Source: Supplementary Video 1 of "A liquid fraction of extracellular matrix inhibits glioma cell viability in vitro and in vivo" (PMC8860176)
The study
The authors prepare a concentrated saline-soluble fraction of extracellular matrix from decellularized pig urinary bladder (ECM-SF) and test what it does to glioma cells and non-neoplastic brain cells in culture, and to rats.

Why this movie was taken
It is one of three time-lapse recordings, of HMC3 (an immortalized, non-neoplastic human brain cell line) and two patient-derived glioma cultures. Cells were plated in 12-well plates, left to attach overnight, then given medium with 3 mg/mL ECM-SF and 1.5 uM NucView 488. This reagent becomes fluorescent (green) when cut by active caspase-3, and can also be cut by caspase-7; the signal is expected in nuclei. Single panel, green channel only; one image every 10 min for 12 h. No scale bar or clock is visible.

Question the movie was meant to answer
Is there caspase activity in these cells during exposure to ECM-SF, and if so, when and in how many cells?

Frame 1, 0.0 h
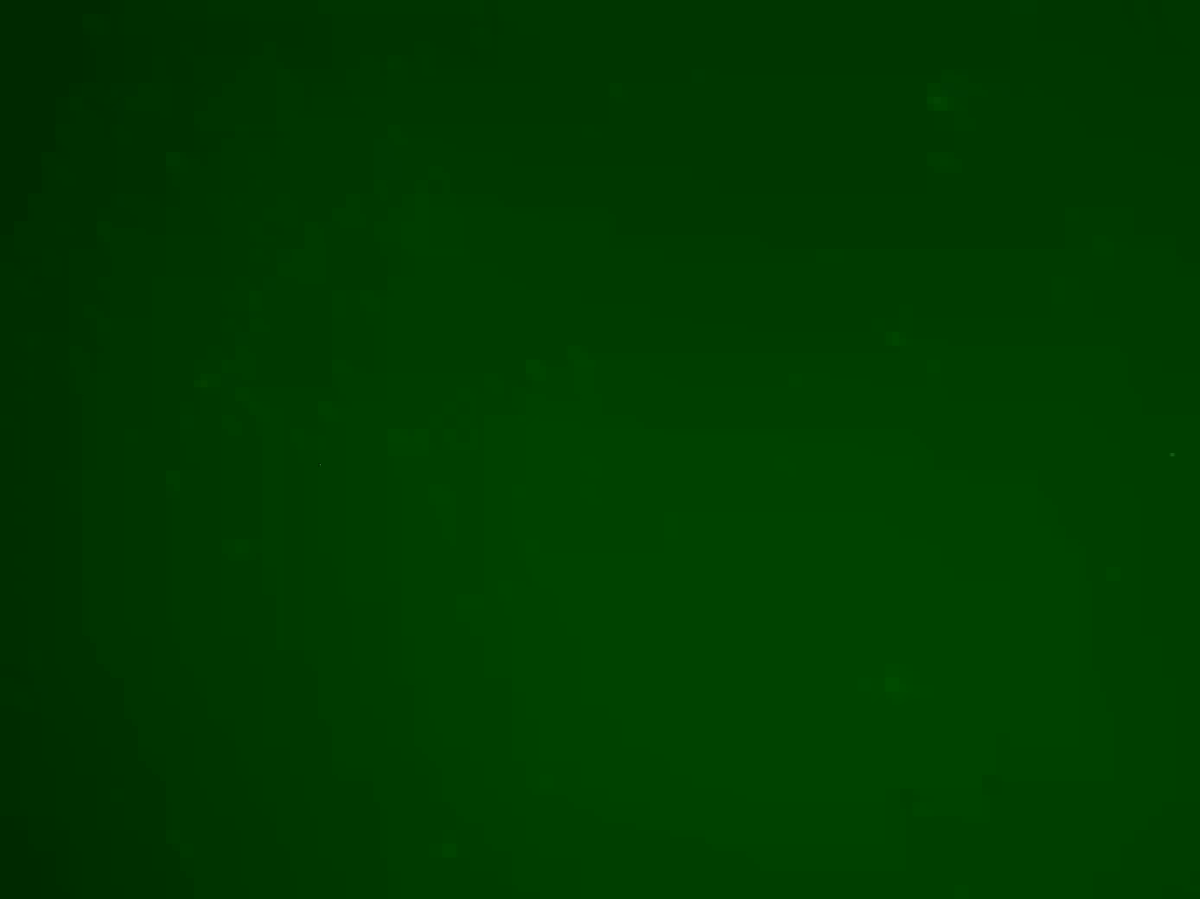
The cells here are HMC3, an immortalized, non-neoplastic human brain line growing attached to plastic. HMC3 is usually described as microglial, though a recent gene-expression analysis places it closer to astrocytes (PMC12623408). In a healthy cell, caspase-3 and caspase-7 sit in the cytoplasm as inactive precursors. Death-receptor signalling through caspase-8, or mitochondrial cytochrome c release through caspase-9, cuts them into active executioners that dismantle the cell. NucView 488 enters living cells as a DNA dye held off DNA by a DEVD peptide; once an executioner caspase cuts the peptide, the freed dye binds DNA and lights up the nucleus. ECM-SF, a mixture of soluble matrix components, now bathes the cells, and the experiment asks whether it pushes them into this pathway.

At this first time point almost no cell shows executioner caspase activity: no nucleus stands clearly above the diffuse background, which probably comes from medium, reagent and uneven illumination. The few faint spots could be weakly labelled nuclei, cells that died during plating, or autofluorescent debris, and only their later behaviour can separate these. Because uncut dye leaves living cells unseen, the frame gives neither their number nor their shape, so caspase-positive cells can be counted later but not turned into a fraction.

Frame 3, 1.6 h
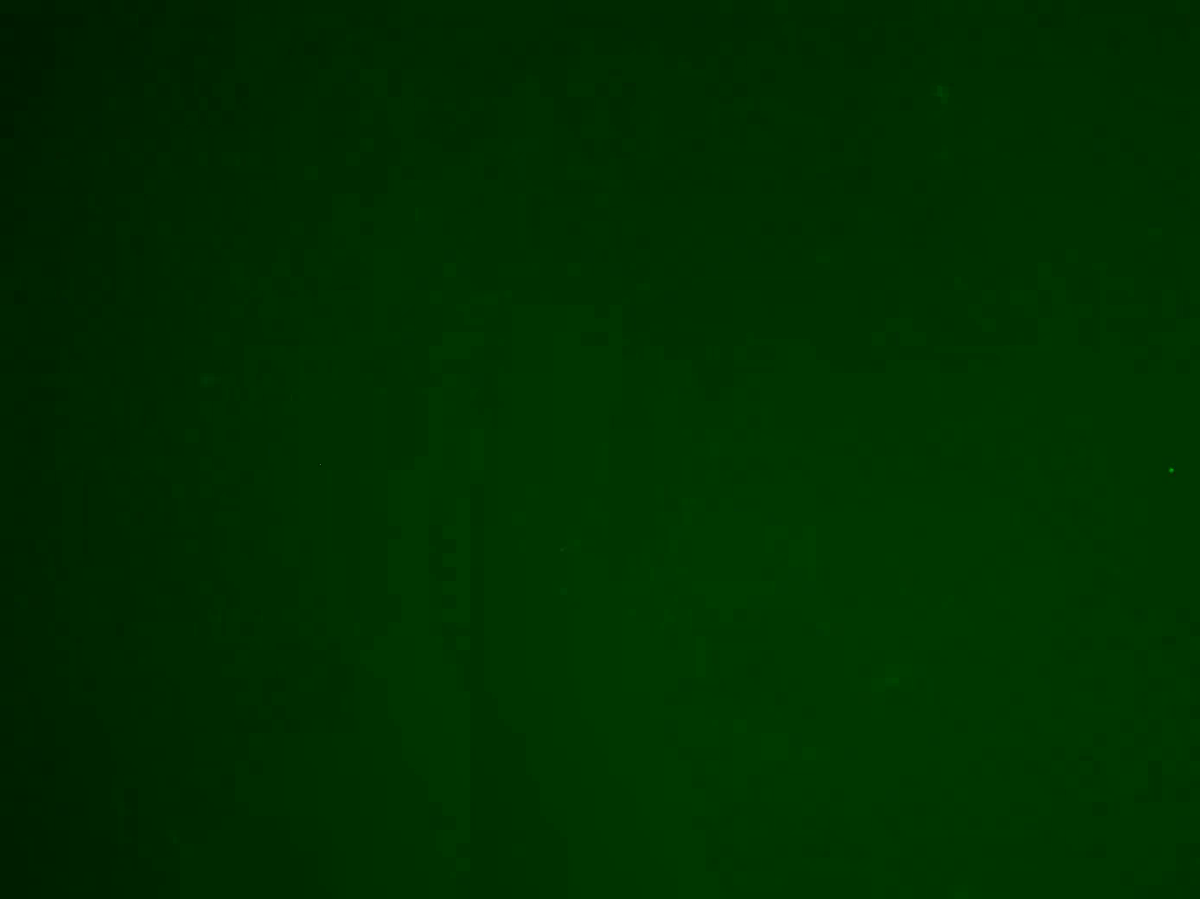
The cells do not visibly switch on executioner caspases in this interval: no new nucleus lights up. At one image every 10 min, this third image falls only about 20 min into the recording. Of the faint diffuse spots present at the start, most fade, and the one near the upper edge of the field stays weak. Caspase cleavage would keep releasing dye that accumulates on DNA, so a nucleus in active apoptosis should brighten; these spots are more probably debris, autofluorescence or cells already dead. One tiny point at the side edge of the field sharpens and shifts, but it looks too small for an intact nucleus and could be a drifting particle or an apoptotic fragment. The overall dimming probably reflects bleaching or medium and focus changes, not falling caspase activity.

Twenty minutes of silence is weak evidence. It shows no immediate caspase response to ECM-SF, but receptor or mitochondrial signalling would usually need longer to activate executioners, and in other cell types that delay varies from cell to cell. Caspase-independent injury would also go unseen here.

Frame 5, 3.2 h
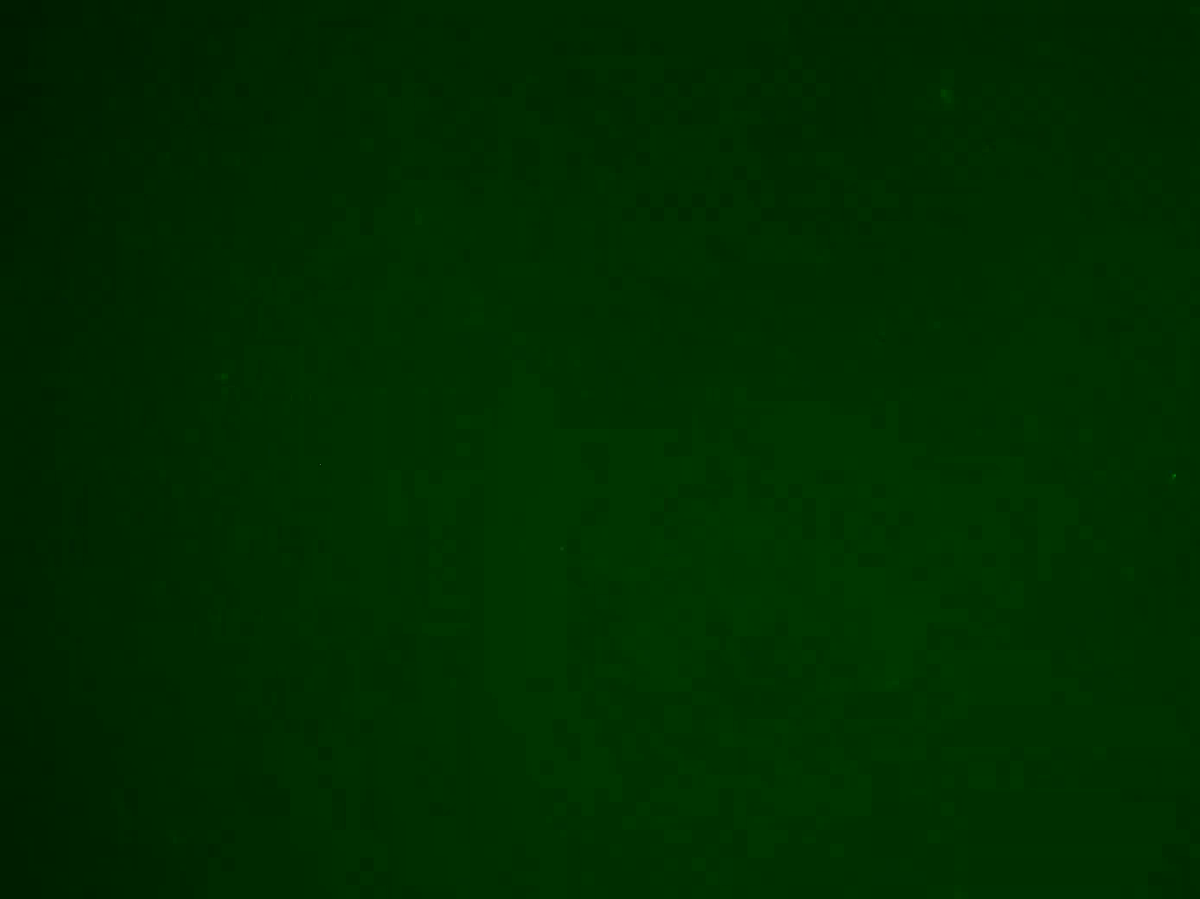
At about 40 min in the recording (fifth image), the cells still show no detectable rise in executioner caspase activity: no new nucleus-sized signal appears. The tiny point at the side edge of the field shifts again and loses about half its contrast, and a diffuse spot in the lower part of the field fades into the background. That fits debris or an old fragment better than a nucleus gathering freed dye, although focus drift and compression could also hide a very weak signal. The spot near the upper edge gains some contrast as it narrows, too little so far to read as dye accumulating on DNA.

Cells exposed to ECM-SF therefore either are not receiving a strong death signal or, as would be expected this early, are still below the threshold for executioner activation. In other cell types XIAP holds caspase-3 and -7 in check until mitochondria release SMAC, which inactivates it (PMC4461398), but this movie cannot show whether that happens here.

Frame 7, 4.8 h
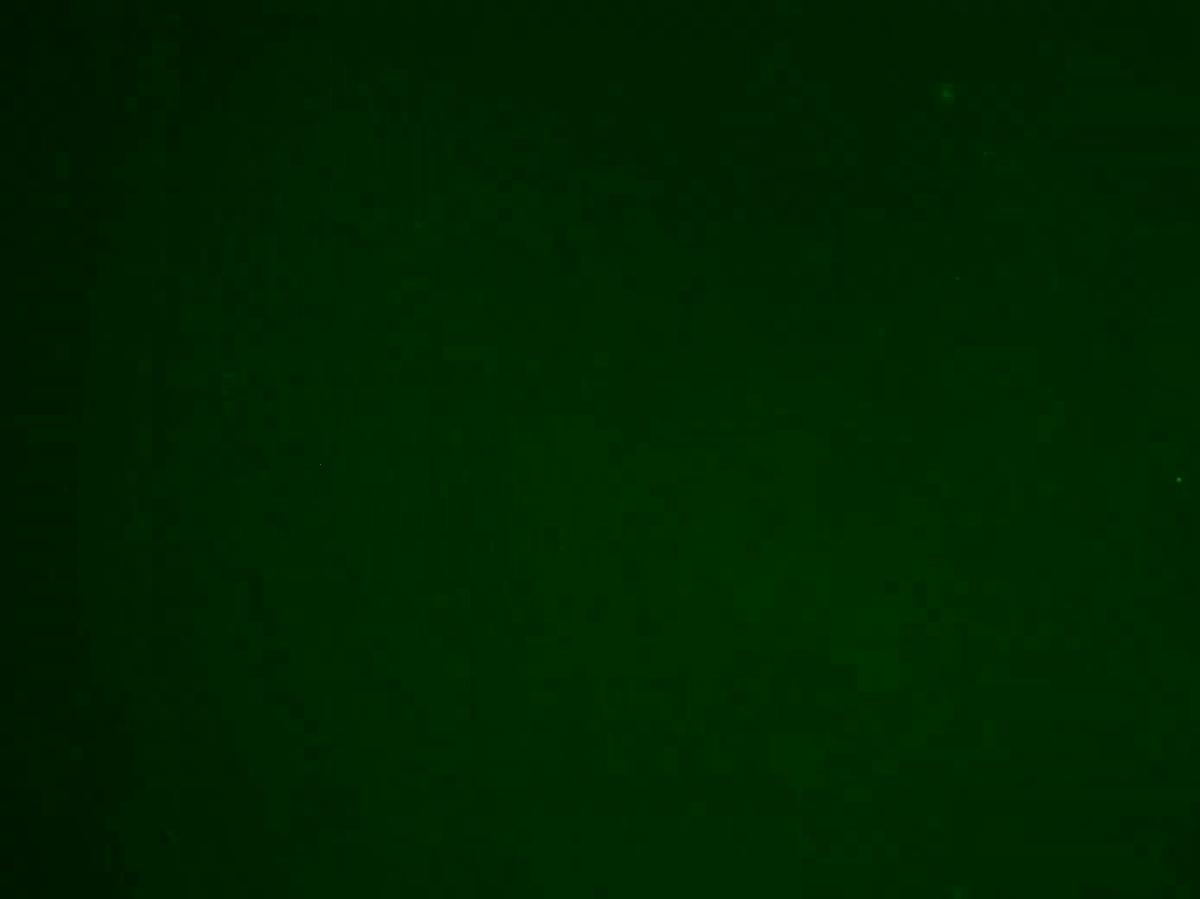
One hour into the recording (seventh image), the cell population shows no wave of executioner caspase activation. The faint spot near the upper edge of the field becomes rounder and clearer, its contrast having about doubled since 20 min while the diffuse background dims. It could be a single nucleus beginning to bind freed NucView dye, but it also narrows as it sharpens, so a change of focus could explain the gain equally well. Caspase-3 or -7 activity would be supported if it keeps brightening. The tiny point at the side edge of the field is still there, slightly displaced, so its earlier weakening was not a lasting loss; it remains too small to read as an intact nucleus.

An hour without synchronous nuclear labelling means ECM-SF does not trigger caspases almost at once across the culture. It says little about a slower response, because most cells may simply not yet have crossed the threshold for executioner activation, and caspase-independent injury would remain unseen.

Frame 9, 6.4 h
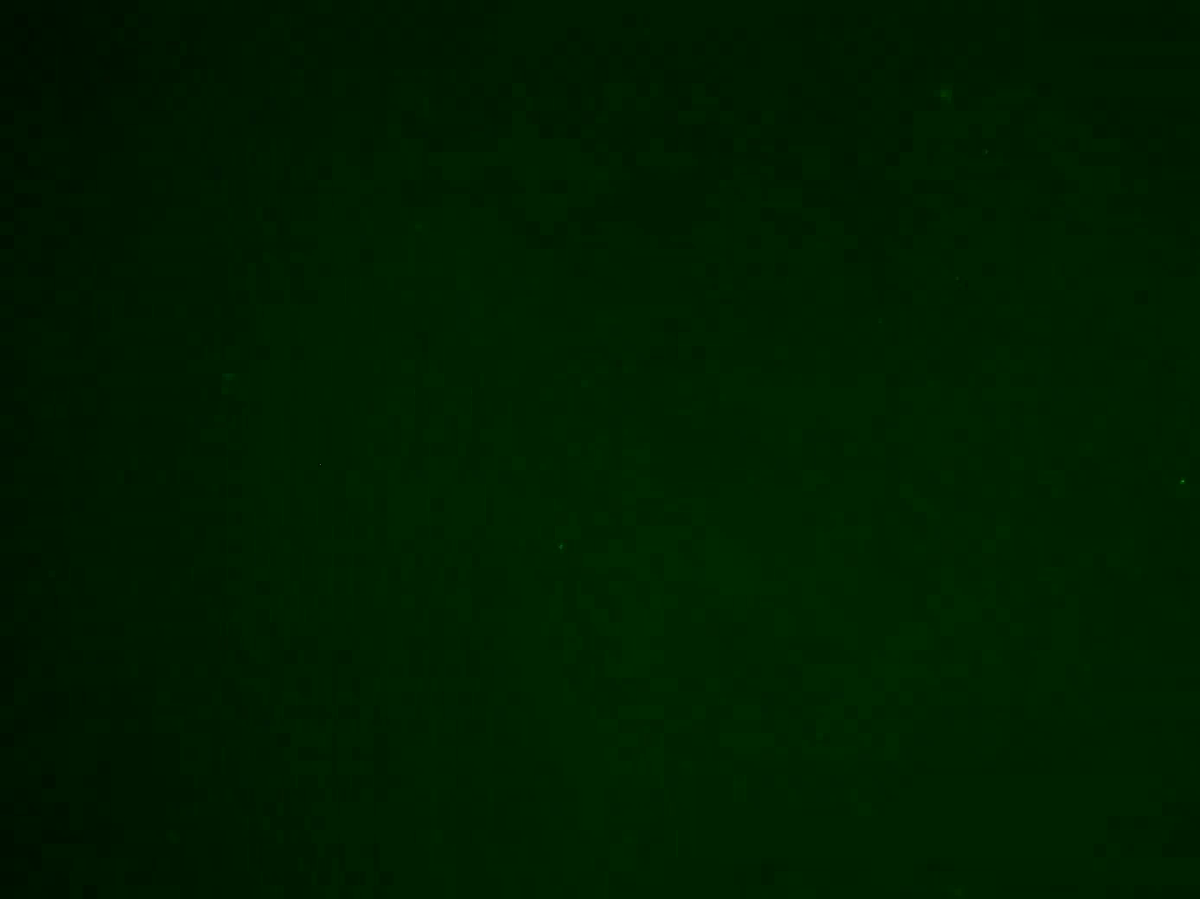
At about 80 min in the recording (ninth image), the cells still show no executioner caspase response across the population. The candidate nucleus near the upper edge of the field did not keep brightening: it loses about a fifth of its contrast and some of its round outline as the background dims. NucView freed by caspase-3 or -7 stays bound to DNA, so an apoptotic nucleus would be expected to hold or gain signal. This makes the single-nucleus reading less likely, although a dying cell lifting out of focus could fade in the same way.

One tiny point near the middle of the field, barely detectable at 1 h, sharpens over the next two images. It is much smaller than that candidate, so it is more probably a particle or fragment coming into focus than an intact nucleus, but a small condensed apoptotic nucleus is possible. Even if it is one, caspase activation here is an isolated event, such as sporadic death in ordinary culture could produce.

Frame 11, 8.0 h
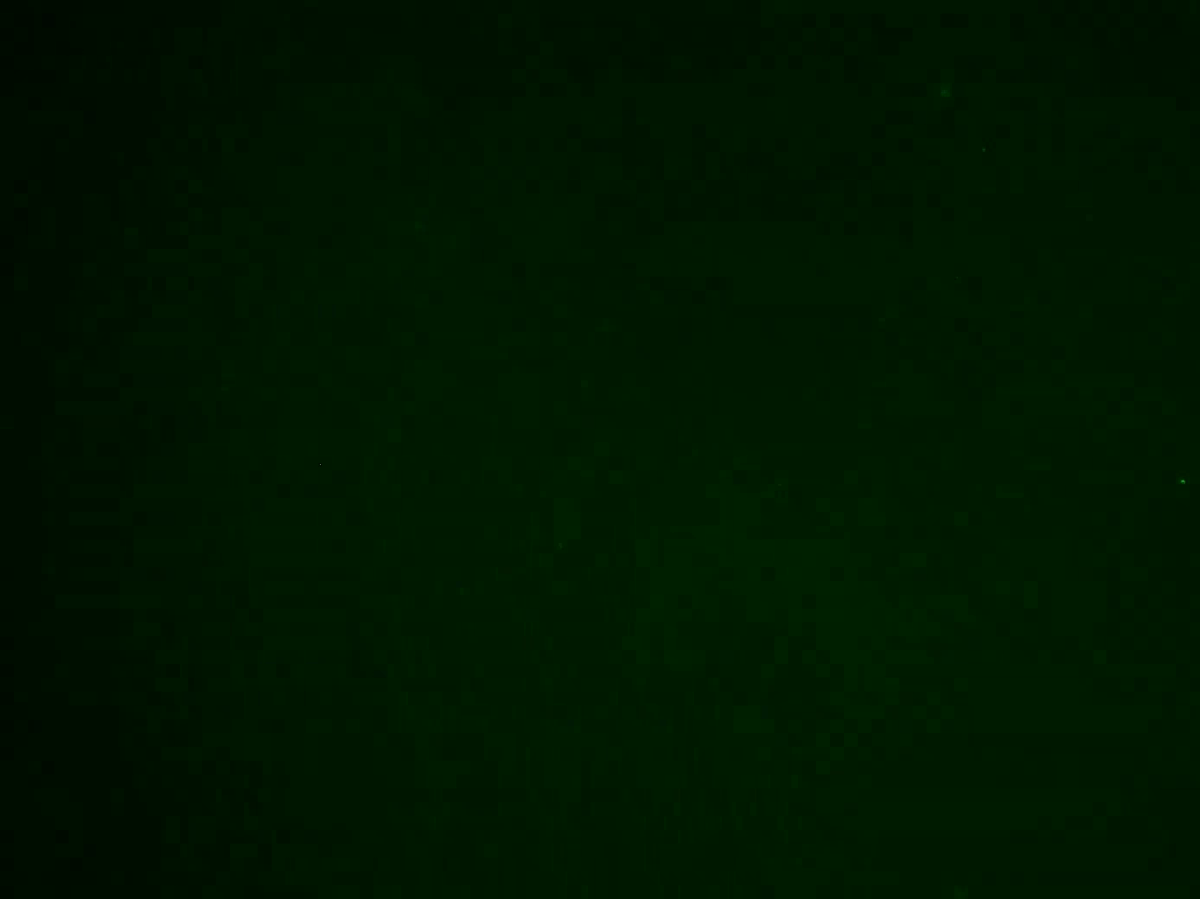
About 100 min into the recording (eleventh image), the cells still show no detectable executioner caspase response: no new nucleus-sized signal appears and gains brightness. The tiny mid-field point that had sharpened drops back to a trace within one image and stays there. So quick a loss fits a change of focus or image quality better than biology, and leaves open whether the point is a particle or a small apoptotic remnant. The candidate near the upper edge stays in place with no further gain, so it fits an old dead cell or attached debris better than a cell now activating caspase-3 or -7. The point at the side edge becomes clearer and another pinpoint sharpens near the candidate, so the dimming background is not taking every signal with it; both are too small for intact nuclei.

Most cells are probably still holding their executioners inactive, perhaps helped by survival signalling from their attachments. The movie cannot test that. Less than two hours in, a later response is entirely possible, and a weak one could lie below detection.

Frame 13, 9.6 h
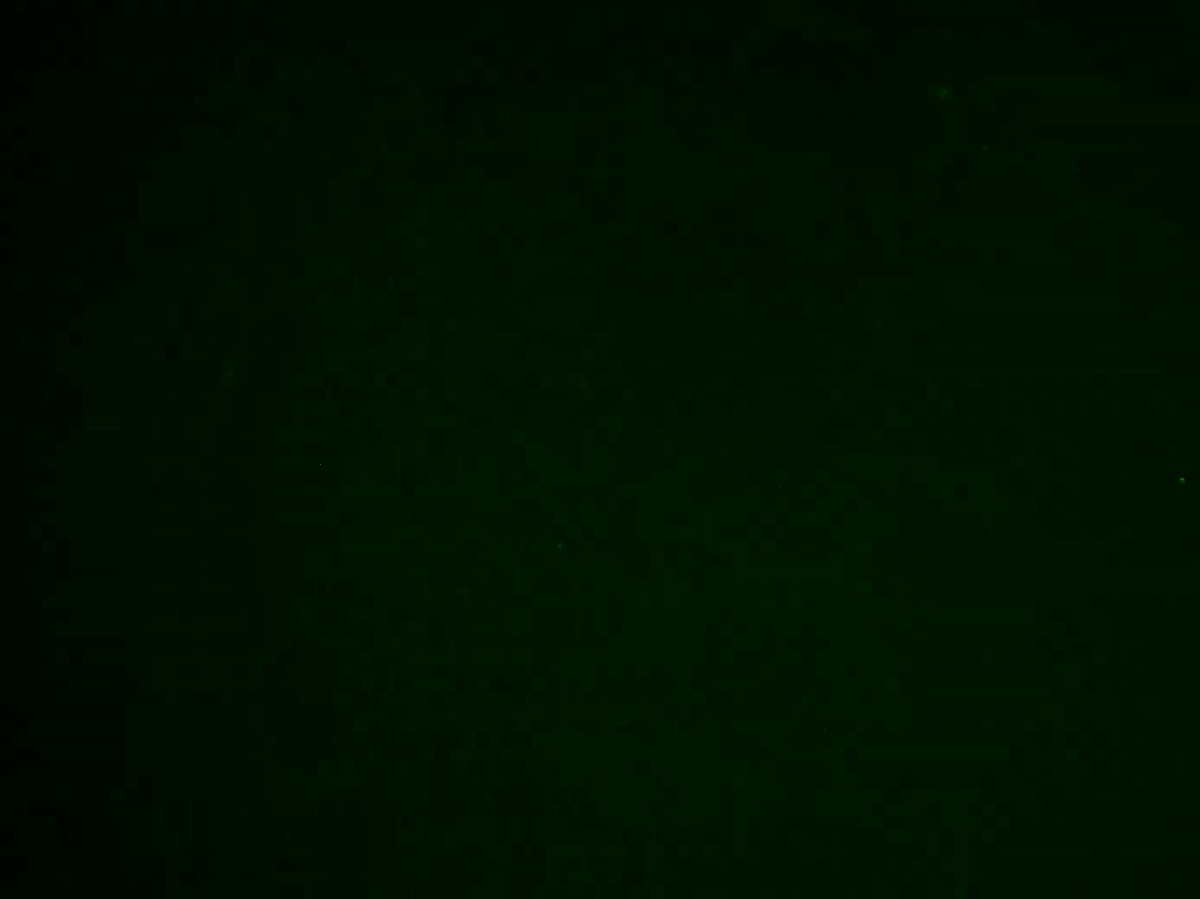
Up to 2.0 h in the recording (thirteenth image), the cells do not turn on detectable executioner caspase activity: no new nucleus-sized signal appears and keeps brightening. The tiny mid-field point returns at the same place about 1.8 h in and weakens again by 2.0 h. An object that comes and goes without moving is probably attached, with focus or compression altering its visibility. Its fading therefore does not exclude a small apoptotic remnant, but its size and lack of steady gain do not support a cell newly activating caspase-3 or -7.

The candidate near the upper edge keeps about the same contrast and breadth while the background dims, so it is not accumulating NucView on DNA. After two hours the population shows no build-up toward a caspase response. In other cell types executioner activation can begin later than this, so cells that will respond and cells that never will would look alike now.

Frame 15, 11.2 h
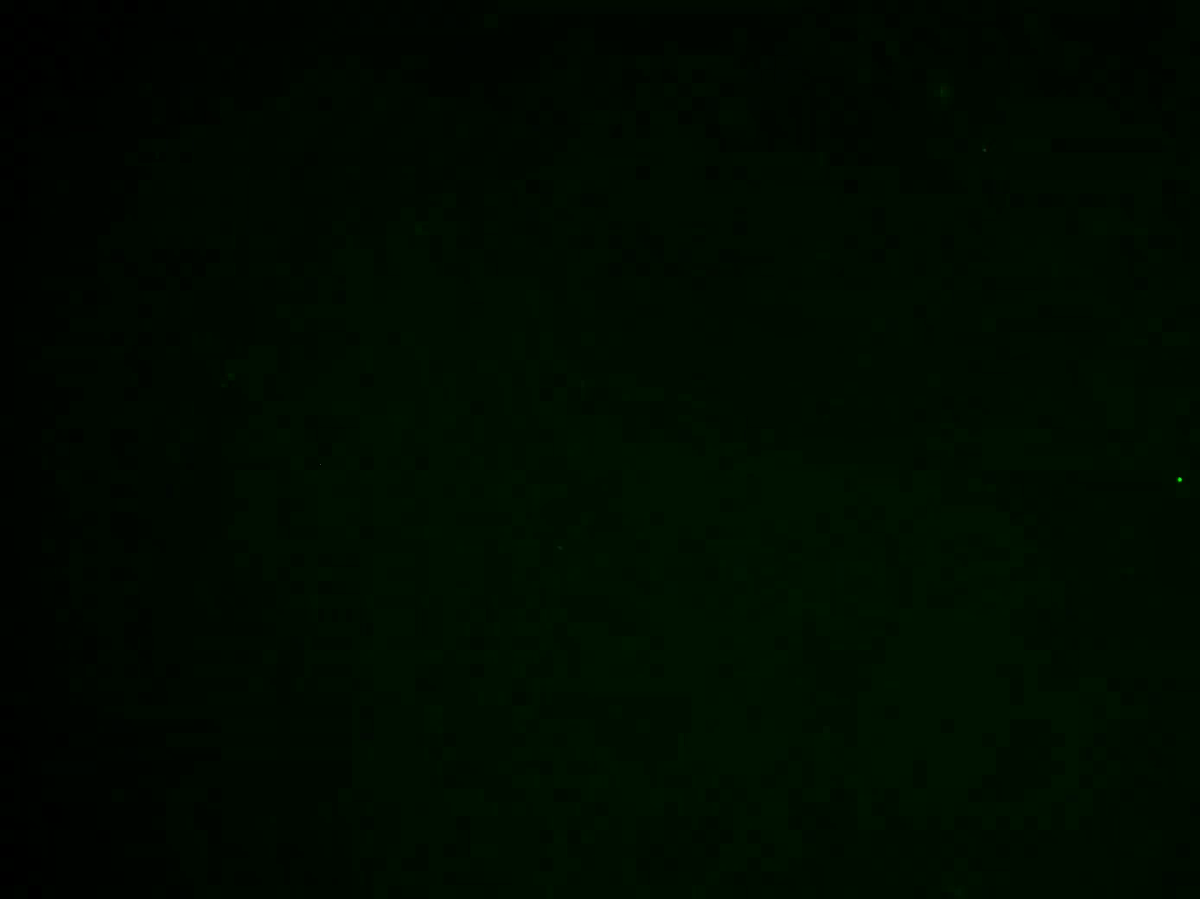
Up to about 2.3 h in the recording (fifteenth image), the cells show no executioner caspase response across the population: no new nucleus-sized signal appears, and the candidate near the upper edge weakens slightly rather than gathering freed NucView. The mid-field point stays in place, barely visible, so it gives no sign of ongoing caspase-3 or -7 activity.

The exception is the tiny point at the side edge, whose contrast about triples over these 20 min while the background dims. A shrunken apoptotic nucleus or fragment binding more freed dye could do this. However, the point has been there from the start, its brightness has gone up and down before, and it remains much smaller than the upper candidate, so a fluorescent particle coming into sharper focus is more probable. Even if it is a caspase-positive remnant, it is one isolated case. Most cells therefore probably still hold their executioners inactive, within what this weak imaging can detect so early in the exposure.

